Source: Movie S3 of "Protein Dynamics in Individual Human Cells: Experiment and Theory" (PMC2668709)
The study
The authors film clones of the human lung cancer line H1299, each with one protein tagged at its own chromosomal locus, and follow the level of that protein in single cells over several days, comparing the measurements with simple mathematical models of protein production.

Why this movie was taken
It is part of the basic description of the clone in which PRC1 (protein regulator of cytokinesis 1) carries an internal yellow fluorescent protein (EYFP) under its native regulation; only one allele is tagged. No drug treatment is mentioned for this movie. It is a single panel: grey is transmitted light, and the overlaid yellow fluorescence, shown in green, reports tagged PRC1. The cells also carry red (mCherry) tags used for computer segmentation, not part of this overlay. Imaging used a 20× objective. The caption gives 46 h in total and one frame per 20 min, but the file has 275 frames, which fits about 10 min per frame if 46 h is right; the interval is therefore unsure. No scale bar or clock is visible.

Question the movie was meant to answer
Where is tagged PRC1 in individual cells, and do its location and brightness change over time?

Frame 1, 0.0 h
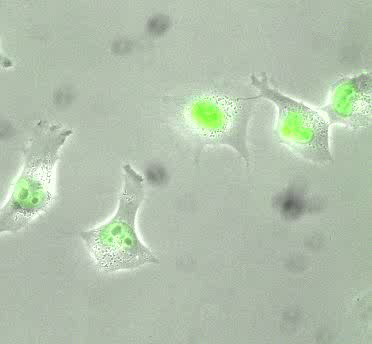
PRC1 is held in the nuclei of these H1299 lung cancer cells, and because every cell is spread flat with an intact nucleus, all appear to be in interphase. From other work, PRC1 crosslinks antiparallel microtubules and reaches the spindle only after the nuclear envelope breaks down; as Cdk1 activity falls in anaphase it is dephosphorylated, gathers at the midzone and recruits partners such as KIF4A (PMC8500333). Its level normally climbs through S and G2 and falls after division. Since EYFP sits in one allele at the native locus, its signal should follow this regulation, though it reports only the tagged share of PRC1.

The cells already differ. Two dimmer cells have PRC1 through the nucleoplasm, with nucleoli standing out as dark bodies that probably exclude it; they are also dense in transmitted light, which may add to the contrast. Their three neighbours are brighter in graded steps: two nuclei average about 2 and 2.6 times the dim ones, the brightest partly saturated, and the third only about 1.5 times. One of the bright nuclei is lobed and carries a small, denser PRC1 body on one lobe. The brighter cells are probably later in the cycle, but stable cell-to-cell differences in expression could look the same in one frame. Following each cell to division, to see whether PRC1 accumulates, moves to the midzone and drops in the daughters, will separate these.

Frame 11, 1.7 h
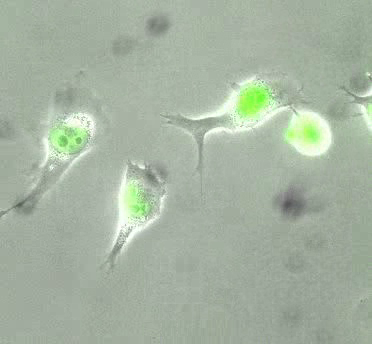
One of the bright cells has pulled in and rounded up, probably entering mitosis, which supports the idea that high PRC1 marks cells late in the cycle. It loses its spread edges over the first hour, then becomes a sphere held to its neighbour by a thin strand. In other cells, adhesion disassembly and rising cortical tension do this, making room for the spindle. Between 1.3 and 1.7 h its PRC1 loses the sharp nuclear outline and spreads into a broad, graded cloud, which fits envelope breakdown, although the sphere's thickness blurs it too. The small PRC1 body that sat on the nuclear lobe at the start stands clear of the main mass by 1.0 h and keeps its form while the rest disperses, so it is probably a distinct structure, such as a vesicle or a remnant of an earlier division, with a micronucleus less likely. Detachment or early death could also round a cell, and only a midzone and two daughters would confirm division.

The other cells are crawling. The neighbour extends a lamella behind which long tails trail, the two dimmer cells have moved and repolarised, and the third bright cell slides out at the edge of view, so its fate is lost. PRC1 stays nuclear in all of them, with no clear change in level.

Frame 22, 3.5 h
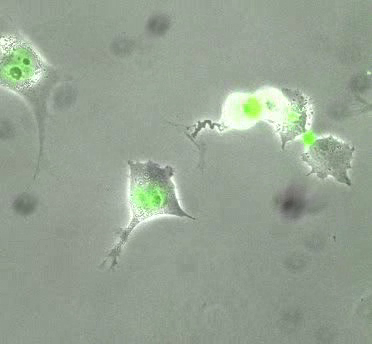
Two of the bright cells have now divided or are dividing, which confirms that their high PRC1 marked cells near mitosis and rules out death as the reason the first one rounded. That cell furrows by 2.4 h, and its daughters then flatten and pull apart while PRC1 condenses into one intense body between them. This is probably the central spindle compacted into the intercellular bridge, where bundled antiparallel microtubules hold PRC1 for abscission. One daughter has weak central signal and the other almost none, so much of the remaining PRC1 sits in the bridge; degradation may add to the drop.

The bright neighbour reels in its tails, leaving retraction fibres, and is spherical by 3.2 h with PRC1 spread more widely, consistent with envelope breakdown, though the halo adds brightness. By 3.5 h it has two lobes and PRC1 is a compact mass near the cleft, probably the midzone.

The two dimmer cells keep crawling with PRC1 in the nucleus, so the redistribution is confined to dividing cells.

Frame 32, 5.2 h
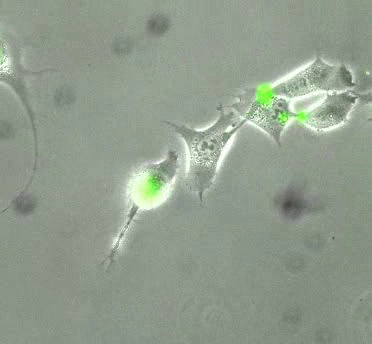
The second bright cell completes furrowing, and its daughters respread by 4.4 h and pull apart, drawing the link between them into a thin strand by 4.9 to 5.2 h. Almost all visible PRC1 stays in one dense body at their junction, while both re-formed nuclei show nucleoli but very little PRC1. That supports the earlier midzone reading: PRC1 was probably swept with the bundled microtubules into the midbody instead of being shared out. Overlay saturation may exaggerate the body's size.

The first pair still carries its bridge body nearly 3 h after furrowing, so abscission is slow or the remnant persists; cutting itself is not resolved. In one of these daughters, a diffuse PRC1 cloud tightens by about 4.7 h into a small body that then looks ring-like, perhaps a vesicle or micronucleus, and possibly the compact body its mother carried into mitosis.

One dimmer cell now rounds from about 4.5 h, keeping a tail and a small lamella, with PRC1 still central. Its summed PRC1 signal, steady near 3 h, is about a third higher by 5.2 h, so it is still loading PRC1. If this is mitotic entry, its earlier dimness probably combined a less advanced stage with cell-to-cell variation.

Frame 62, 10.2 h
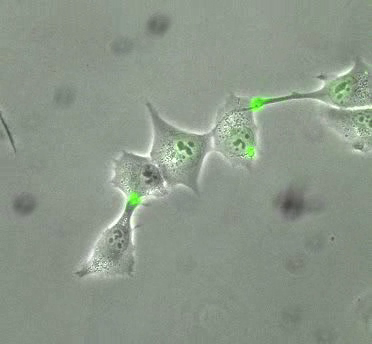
The dimmer cell was indeed entering mitosis, so its earlier dimness did not mean it was early in the cycle. It is a sphere by 5.9 h with its PRC1 spread more widely, and by 6.5 to 6.7 h it has two lobes with PRC1 compacted between them. By 7.7 h the daughters are respreading on either side of the PRC1 body, and one then stretches along the mother's retained tail, as if guided by its leftover adhesions. At 10.2 h their nuclei still show almost no PRC1.

The older daughters are refilling. A faint PRC1 signal, excluded from nucleoli, is measurable in one nucleus by about 7 to 8 h and roughly doubles by 10 h, probably through new synthesis plus import in the next cycle; return of protein from the bridge could contribute.

One pair appears to complete abscission. At 6.9 h its PRC1 body sits at one daughter's end of the thin strand; from 7.2 h it slides along the strand, reaches the sister by about 7.6 h as the strand disappears, and lies beside her ring-like body by 8.2 h. The bridge was probably cut on the first daughter's side and the remnant reeled in by the other. The second bridge keeps its PRC1 body, and PRC1 extends along the process stretching from it, so microtubule bundles probably persist there. Because one cell bore both links, the sister pairing is uncertain.

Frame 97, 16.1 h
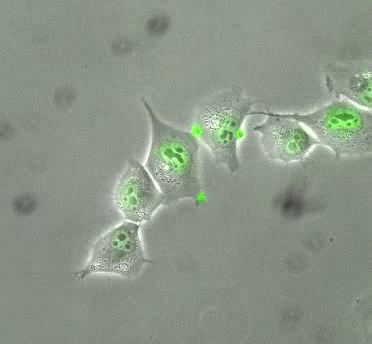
The cells are rebuilding their nuclear PRC1 store. Signal rises gradually between dark nucleoli, about threefold from 10 to 16 h in one of the older daughters. The pair born near 6.7 h has almost none at 10.2 h but clear nuclear signal by 16.1 h, one sister ahead of the other. New synthesis with nuclear import probably dominates, since older nuclei fill while the bridge body still holds PRC1.

The midbodies are released in different ways. The older bridge gives way between 13.1 and 13.3 h: a PRC1-rich bundle, probably microtubules, snaps free of the body and recoils into one daughter, while the body stays on the other cell and crosses her to the far edge by 15.1 h. This fits severing of the bridge beside the midbody, although the thinned strand persists without PRC1. The younger pair's body, dwindling from about 12.3 h, slips into one sister by about 13.6 h and fades there by 14.1 h, through dispersal or degradation.

The ring-like body moves between nuclear region and cell edge, making a second remnant or vesicle likelier than a micronucleus. Another PRC1 body drifts in over bare substrate from outside the view between 15.6 and 15.9 h and lodges at a neighbour's corner. It was therefore free in the medium, probably a shed midbody remnant; in other cultures such remnants are taken up by non-sister cells (PMC7994562).

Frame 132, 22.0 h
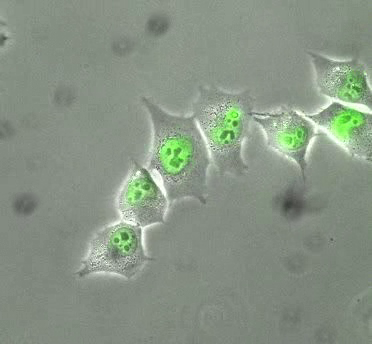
The cells keep loading PRC1 into their nuclei, as expected for a store built up through interphase; no cell divides. Signal strengthens gradually while nucleoli stay dark, by about half in one of the older daughters since 16 h. The two brightest cells, probably older daughters, lead, whereas the adjoining pair at the chain's end, probably the younger sisters, lags. Timing of birth could explain this order, but expression differences could add to it.

The brightest cell may be nearing mitosis: by 22.0 h it has drawn back its broad process, leaving a strand, and its PRC1 looks smoother with a less sharp nuclear edge. It is still spread, so rounding must confirm this; saturation or nuclear deformation could mislead.

The division remnants are mostly cleared. The body that crossed its cell moves inward at 17.1 h, dims to a speck by about 17.5 h and is lost by about 19 h. The body that arrived from the medium leaves the cell corner by 17.6 h, lies against the nucleus from about 17.8 h, and has faded by 19.3 h. This path fits uptake into a cell that did not make it, followed by degradation or dispersal. The ring persists. It coincides with a rimmed, vesicle-like structure in transmitted light and lies against the nuclear tip by 22.0 h, so a vesicle or remnant is likelier, though a micronucleus is not excluded.

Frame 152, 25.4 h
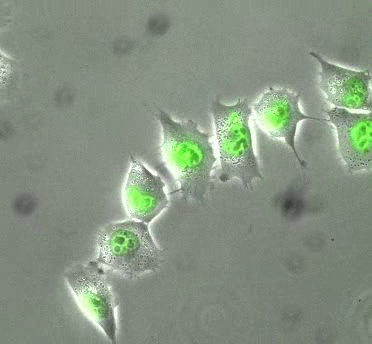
The cells are still in interphase, crawling while they hold and build their nuclear PRC1 store; none divides. The brightest cell corrects my last note: it spreads a new lamella from about 22.8 h and by 23.7 h shows a sharply outlined nucleus with dark nucleoli, so its earlier retraction and blurred signal probably reflected migration and nuclear deformation, not mitotic entry.

Its neighbour retracts its processes and shifts toward the next cell, trailing a tail and a strand drawn thin by 24.8 h. This cell and the large central one become more compact and their PRC1 looks stronger, but nucleoli remain visible. Early mitotic rounding is possible, though thickening and halo could explain part of the brightening. The chain's last cell still lags.

A cell enters from outside and reaches the chain's end within about 1.7 h, its PRC1 also nuclear. The ring-like body moves off the nuclear tip and stands clear of the nuclear outline at about 24.7 h before lying close to it again by 25.4 h. It is therefore a separate body, favouring a vesicle or remnant over a nuclear lobe; a micronucleus remains possible.

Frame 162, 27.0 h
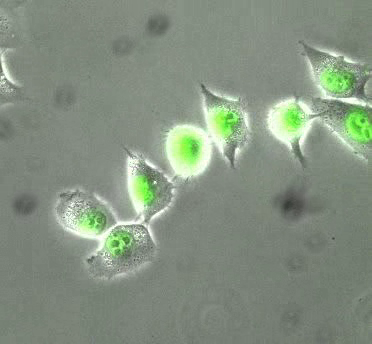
Two cells now pull in and round up, so the compaction noted at 25.4 h was probably the start of mitotic entry. The large central cell's nucleoli lose contrast by about 25.9 h, and its processes withdraw until it is a sphere at 27.0 h. PRC1 fills much of this cell around a denser patch, which fits envelope breakdown, though the phase halo inflates the spread. The tailed cell rounds mostly between 26.7 and 27.0 h, keeping its tail and a link to its neighbour. If both cells were born around 2.4 to 3.5 h, their cycle is roughly one day on this clock. Only a midzone and two daughters would confirm division.

The newcomer snaps in its rear tail by 25.7 h and crawls around the end cell behind a ruffling lamella. The end cell then spreads into the vacated side, perhaps repolarising after contact. Both keep PRC1 nuclear around dark nucleoli, so migration alone does not release it.

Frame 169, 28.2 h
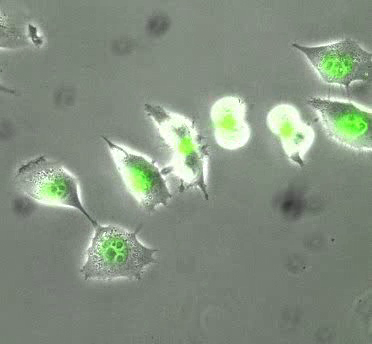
Three neighbours divide almost together, confirming that the rounding at 27.0 h was mitotic entry. The large central cell furrows between 27.5 and 27.9 h and the tailed cell by 28.0 h. A third cell between them rounds within about 20 min, from 27.2 to 27.5 h, and is two-lobed by 28.2 h. In each, PRC1 goes from filling much of the sphere to a compact body at the cleft, probably as anaphase frees it to bundle midzone microtubules. The halo hides how much remains elsewhere. This near-synchrony fits cells born around 2.4 to 3.5 h, with a cycle near 25 h on this clock, though lineage is uncertain.

The central cell's daughters are already respreading by 28.2 h, and one of the tailed cell's daughters extends along its mother's tail, again suggesting that retained adhesions guide spreading.

The interphase cells crawl apart: one end cell draws out a tail still attached to its neighbour, while another link thins and is lost by 28.2 h. Their PRC1 stays nuclear.

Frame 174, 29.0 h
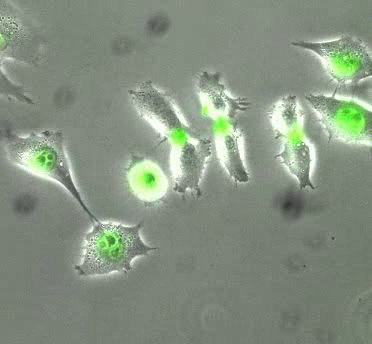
The three dividing cells move from furrowing into two-daughter cytokinesis, with PRC1 held at the bridge. The middle pair still has rounded lobes at 28.2 h but extends ruffling edges by 28.5 h. All three pairs then elongate away from the cleft, probably as cortical tension falls and adhesions re-form at the outer ends. As the cells flatten and the halo fades, the daughter bodies prove nearly empty of PRC1, answering the doubt at 28.2 h: most visible tagged protein is in the compact junction body, probably bound to bundled midzone microtubules.

In the middle pair, a smaller PRC1 body lies beside the main one from 28.4 h and sits apart in one daughter by 29.0 h. It has a ring outline at 28.4 h, and its mother was the cell that carried the ring-like body, so it is probably that body passed intact through mitosis. A micronucleus should have lost much of its free PRC1 when the envelopes opened, which favours a vesicle or an old division remnant; a displaced microtubule bundle is less likely.

A fourth cell, next to the first pair, draws in its processes and becomes a sphere mainly between 28.7 and 28.9 h, probably entering mitosis. The linked end cells keep PRC1 nuclear around dark nucleoli.

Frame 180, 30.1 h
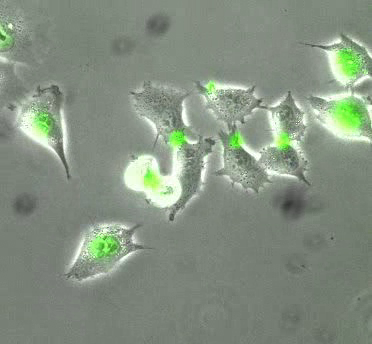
The fourth rounded cell divides, confirming that it had entered mitosis. It stays spherical with a central PRC1 patch for about an hour, then is two-lobed by 30.1 h, one frame after it was still round. PRC1 now lies across the cleft, probably on the midzone, though halo obscures any left in the lobes.

The middle pair separates early: a gap opens between the sisters from 29.2 to 29.4 h, about an hour after furrowing, and one sister keeps the large PRC1 body at her inner edge. This may be abscission, with the midbody inherited unequally, but a very thin link could be missed. Her sister carries the smaller body to her far edge as she respreads. The other two pairs keep their junction bodies while flattening, and daughter nuclei still lack visible PRC1.

Of the cells beside the group, two grow more compact with stronger PRC1 and fainter nucleoli, perhaps nearing mitosis. The linked end cells part between 29.9 and 30.1 h, and the released tail shortens.

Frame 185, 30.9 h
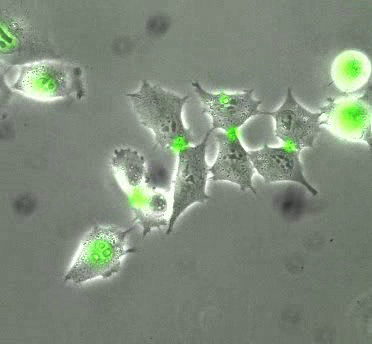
Two more cells, beside the divided group, round up, probably entering mitosis, which supports the suspicion at 30.1 h. The upper one pulls in its processes and is spherical by 30.6 h. The lower follows by 30.9 h, still held by short attachments. PRC1 remains densest centrally, and the halo hides whether their envelopes have broken down.

The fourth dividing cell's daughters respread from 30.2 h, pushing ruffles away from the cleft while PRC1 stays in the bridge. Across the older pairs, nuclei show dark nucleoli but almost no PRC1, so refilling has not visibly begun.

The middle sisters now meet around the large PRC1 body, so the gap I called possible abscission may have hidden a thin link, or they have touched again. The upper sister's small PRC1 body moves from her edge inward beside or over the nucleus, favouring a mobile remnant or vesicle over a fixed bundle.

The migrating one of the two end cells, the former newcomer, snaps in its long tail by 30.2 h, compacts, then spreads a new lamella. Its nucleoli stay visible within nuclear PRC1, so this is repolarisation, not mitosis.

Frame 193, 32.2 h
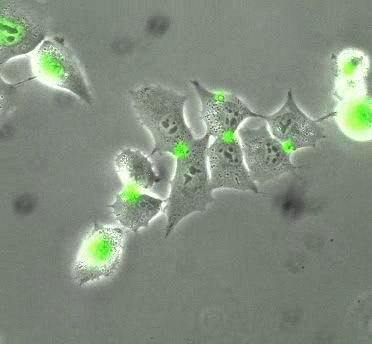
The upper of the two rounded cells cleaves: after more than an hour round it is two-lobed by 31.9 h, and its PRC1 has compacted at the cleft with only a weak haze left in both lobes. This is probably midzone loading at anaphase, completed within one frame; halo and tilt make the PRC1 seem to lie in one lobe. The lower cell withdraws its short attachments and stays a sphere, probably before anaphase.

The end cell that stayed behind when its migrating neighbour broke away may now be following: its nucleoli fade within the PRC1 signal from about 31.4 h and it becomes thicker. It has not rounded yet. The neighbour that crawled away keeps its nuclear PRC1 and trails a fine strand.

The older daughters flatten against one another, keeping PRC1 in their junction bodies and almost none in nuclei with dark nucleoli. The fourth pair respreads more slowly around its broad body. The small body in the upper middle sister is ring-like at her outer edge, well away from her main nucleus, favouring a remnant or vesicle, though a micronucleus remains possible.

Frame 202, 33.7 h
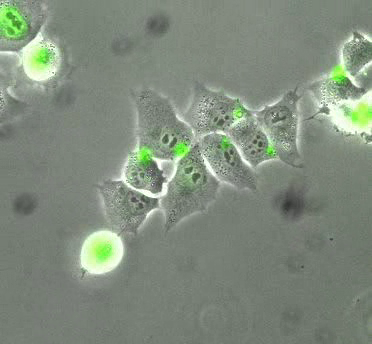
The cells are still dividing in turn, while the older daughters dispose of their midbodies. The upper pair is now well into cytokinesis: its daughters respread around the PRC1 body at the cleft by 33.7 h. The lower one furrows between 32.9 and 33.2 h, then ruffles as PRC1 stays massed centrally. Two further cells become spheres. The cell that had crawled away is round by about 33.2 h, although its PRC1 is still compact and central, so its nucleus may be intact. The end cell left behind rounds by 33.6 to 33.7 h with PRC1 spreading outward, as expected if its envelope is opening.

The fourth pair's PRC1 body leaves the junction after 33.2 h and crosses one daughter to her far edge by 33.7 h, probably a severed remnant, although a still-attached bridge swung around is possible. The middle pair's shrinking body shifts into the lower sister, while the ring-like body slides along the upper sister's edge, favouring a mobile remnant or vesicle.

One of the first pair's daughters now shows faint nuclear PRC1, about 5 to 6 h after furrowing, as in the previous generation, so interphase reloading has probably begun.

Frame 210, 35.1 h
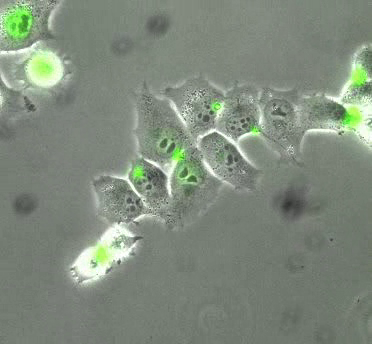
More cells of this division wave are finishing while older daughters clear midbodies and refill their nuclei. The end cell's sphere divides, confirming mitotic entry: it is round at 34.2 h, two-lobed by 34.4 h with PRC1 between the lobes, and its daughters elongate and ruffle by 35.1 h. The other sphere, beside a cell with nuclear PRC1, remains round after nearly 2 h, longer than most here. Its PRC1 stayed compact and central until at least 34.6 h and is only now beginning to spread, so it has probably paused before envelope breakdown, with metaphase delay less likely.

A daughter of the lower dividing cell reaches the neighbouring cell around 34.2 h, then broadens against it, leaving PRC1 in the bridge behind.

The middle pair's midbody breaks into scattered specks from 33.9 h and has nearly vanished by 35.1 h, probably through engulfment and lysosomal degradation, or dispersal. The ring-like body persists. The fourth pair's body shifts inward beside one daughter's nucleus, supporting a severed remnant. Both first-pair sisters now show nuclear PRC1 while their junction body persists, so new synthesis and import probably drive refilling.

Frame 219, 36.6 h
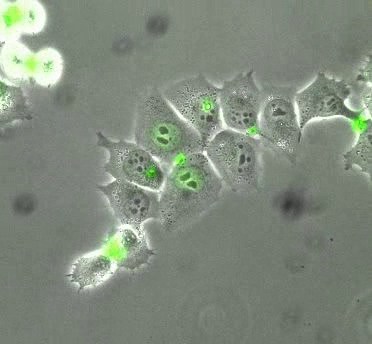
The long-rounded sphere finally divides, and its neighbour, which still held PRC1 in an intact nucleus, needs far less time. The sphere spreads PRC1 through its cytoplasm only at about 35.3 to 35.4 h, some 2 h after it rounded, and is two-lobed with PRC1 at the cleft by 36.4 h. That last step takes about 1 h, the same as in the fourth cell of this wave. Its extra time was therefore probably spent round with an intact nucleus; the movie gives no sign of a slow spindle checkpoint, although envelope and chromosomes are unlabelled. The neighbour keeps dark nucleoli until about 35.6 h, is a sphere by 36.1 h and has two lobes by 36.6 h.

The end cell's daughters and the pair at the chain's far end flatten, exposing nuclei nearly empty of PRC1 beside bright bridge bodies.

The fourth pair's body crosses its daughter cell to the opposite side, mainly between 36.1 and 36.3 h, strengthening the case for a severed, mobile remnant. The ring-like body also drifts inward over its cell. Both first-pair nuclei keep refilling while their junction body persists.

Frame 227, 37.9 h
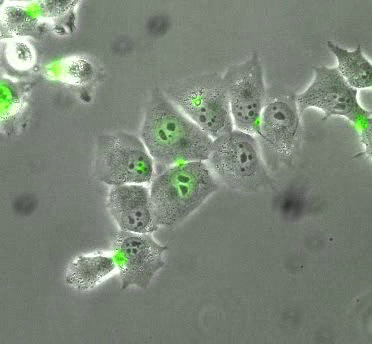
The two newest dividing pairs leave the furrowed stage, and one parts unevenly. Its lobes stay round about the midzone PRC1 until 36.8 h. One sister then blebs and ruffles outward at 37.1 h, and by 37.3 h she has pulled away with essentially all the visible PRC1 at her inner end, while the other stays round and nearly empty. Early abscission with one-sided midbody inheritance is possible, but as with the middle pair, halo could hide a thin link. The other pair flattens while keeping its PRC1 at the junction.

The end cell's daughters also continue out of cytokinesis: their bridge body compacts, and one sister spreads faster.

In the fourth pair, the remnant-bearing sister broadens her lamella while her PRC1 body settles over the nucleus. It looks patchy there because dark nucleoli show through, but it stays a single compact source in the fluorescence, so it has probably not fragmented; overlap cannot be distinguished from nuclear entry. Both first-pair nuclei stay PRC1-positive as their junction body shrinks.

A PRC1-rich cell with probable dark nucleoli moves in beside the separating pair, presumably in late interphase.

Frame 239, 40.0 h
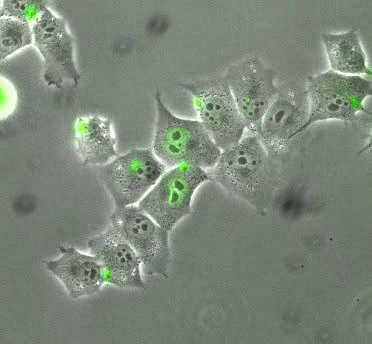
The cells are leaving cytokinesis, and PRC1-rich midbodies are passing to single daughters. The sister who kept all the visible PRC1 crawls to the remnant-bearing cell, dragging that body at her rear. Thin strands from her rear run back toward her now-flattening sister until about 39.6 h, so the abscission I suggested at 37.3 h may have been premature; retraction fibres are also possible. A neighbour's long process, which reaches her rear, pulls free by 40.0 h.

An older pair's bridge body leaves the junction between 39.3 and 39.6 h, and PRC1 specks appear over one daughter's nucleus, suggesting capture and breakup of the remnant. The fourth pair's body shifts off the nucleoli by 40.0 h, favouring a cytoplasmic remnant over nuclear entry. The ring-like body returns to its cell's edge.

Both first-pair nuclei keep their PRC1 while their bridge body persists; younger nuclei remain nearly empty. The PRC1-rich newcomer becomes a sphere by about 39 h, probably entering mitosis.

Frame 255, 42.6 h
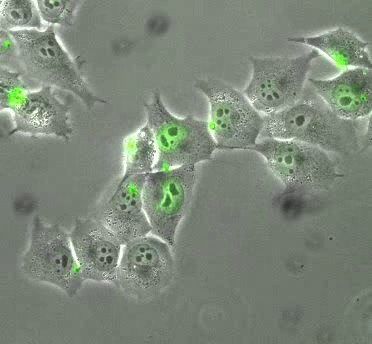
The PRC1-rich cell that rounded near 39 h divides, confirming mitotic entry. It is no longer spherical by 40.5 h, pushes out a ruffling edge at 40.8 h, and by 42.1 to 42.6 h its flattening daughters share a PRC1-rich junction, probably a compacting midzone.

The sister that kept her midbody has now separated: no strand to her sister is visible from 40.0 h. She elongates past the remnant-bearing cell and wedges in beside a first-pair daughter by 41.8 h, her PRC1 still at the trailing side.

Remnants are taken in elsewhere. In the right-hand group, one daughter draws a bridge body, trailing a short PRC1 tail, from her edge to beside her nucleus by about 40.6 h; it shrinks and breaks into specks by 42.6 h while her nucleus fills with PRC1. This is probably uptake and breakdown, with separate reloading or recycling supplying the nucleus. The remnant in the cell the sister passed shifts from over the nucleus to the cell edge and back by 42.6 h, again fitting a cytoplasmic body. The specks over another daughter's nucleus fade by about 41.3 h.

Several central nuclei that were nearly empty now gain faint PRC1 around dark nucleoli, including that of the cell carrying the ring-like body, so reloading is spreading through older daughters. The lower pair's nuclei lag while their junction body shrinks.

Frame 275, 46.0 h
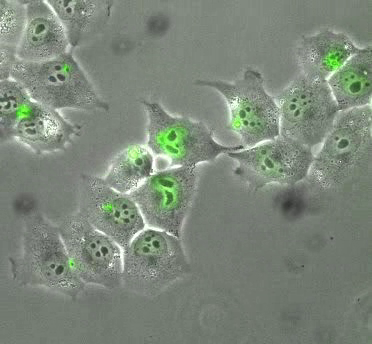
The cells spend these last hours refilling nuclei with PRC1 and clearing midbodies; no cell in view rounds or divides. PRC1 roughly doubles between 43.3 and 46.0 h in several of the emptier central nuclei, around dark nucleoli, and rises only slightly in a first-pair nucleus that is already much brighter. The lower pair lags, still sharing a small junction body.

The first pair's body leaves their contact between 43.1 and 43.8 h, and PRC1 appears beside the upper sister's nucleus, so she probably took up the severed remnant some 16 h after furrowing. A body near the left-hand cells likewise moves to one cell's nucleus by about 44.3 h. At the far right, a cell's dense edge body moves beside or over her nucleus by 43.8 h. It remains one compact source of steady brightness, so the patches seen there are nucleoli showing against it, not a remnant breaking up; saturation could hide a slow loss. The fourth pair's remnant slides off its nucleus from 44.8 h, again favouring cytoplasm. The ring-like body moves from the cell edge to the nucleus but stays distinct.

The newest daughters retain their midbody. Across the movie, PRC1 accumulates in nuclei, concentrates at the division site, then reloads.

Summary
These H1299 cells store PRC1 in the interphase nucleus, concentrate it at the division site, then rebuild the nuclear store. Three cells present at the start divide between about 2.2 and 6.7 h. In each, PRC1 moves from the nucleus, through a broader distribution in the rounded cell, to a compact body between the daughters. From other work, PRC1 gathers at the midzone as Cdk1 activity falls in anaphase (PMC8500333), so this body is probably the midzone and then the midbody. Daughter nuclei are nearly empty at first. They regain faint PRC1 from about 7 to 8 h and fill until the next mitosis, more than tenfold in one nucleus by 24 h, probably by synthesis and import. A second wave of divisions runs from about 27.7 to 36.6 h, with another near 40 h. The six first-wave daughters take roughly 24 to 30 h to divide, and probable sisters can differ by 4 to 5 h, if the tracking and the 10-min interval are right. By 46.0 h many new nuclei are reloading while midbodies move into single daughters and some break up or fade.

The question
The movie answers this clearly for location and partly for amount. Tagged PRC1 is nuclear and excluded from nucleoli in interphase (0.0, 16.1 h). At 29.0 h a rounded cell has PRC1 beyond a central patch, while neighbouring pairs hold it at their junctions. At 35.1 h most daughter nuclei are almost empty beside bright bodies, and by 46.0 h several have refilled. Brightness therefore changes within nuclei. Total PRC1 per cell is only partly readable. In the fluorescence channel one cell's summed signal rises about 1.6-fold between 2.9 and 5.9 h, before it divides, but afterwards the compact bodies saturate, so degradation cannot be separated from concentration into the midbody. Envelope breakdown and spindle microtubules are also unlabelled.

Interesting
1. PRC1-rich bodies outlast furrowing by hours, often go to one daughter and travel across her, sometimes breaking into specks (33.9 to 35.1 h). One arrives through the medium at 15.6 to 15.9 h, lodges on a cell and reaches her nucleus before fading. They are probably midbody remnants taken up unequally, even by cells that did not make them (fairly confident). Imaging MKLP1, plasma membrane and LAMP1, with and without lysosome inhibition, would test uptake and breakdown.

2. First-pair nuclei reload by 33.7 to 35.1 h while their bridge body remains, so new synthesis probably supplies the store (moderately confident). Photoconverting PRC1 in the bridge, or briefly blocking translation, would separate recycling from synthesis.

3. A cell with about half the nuclear PRC1 of its brightest neighbours or less at 0.0 h still divides by 6.7 h, after accumulating more, so cells may complete cytokinesis with different PRC1 doses (tentative, since only one allele is tagged). Measuring tagged and total PRC1 at mitotic entry, alongside furrowing and abscission times, would show whether dose matters.

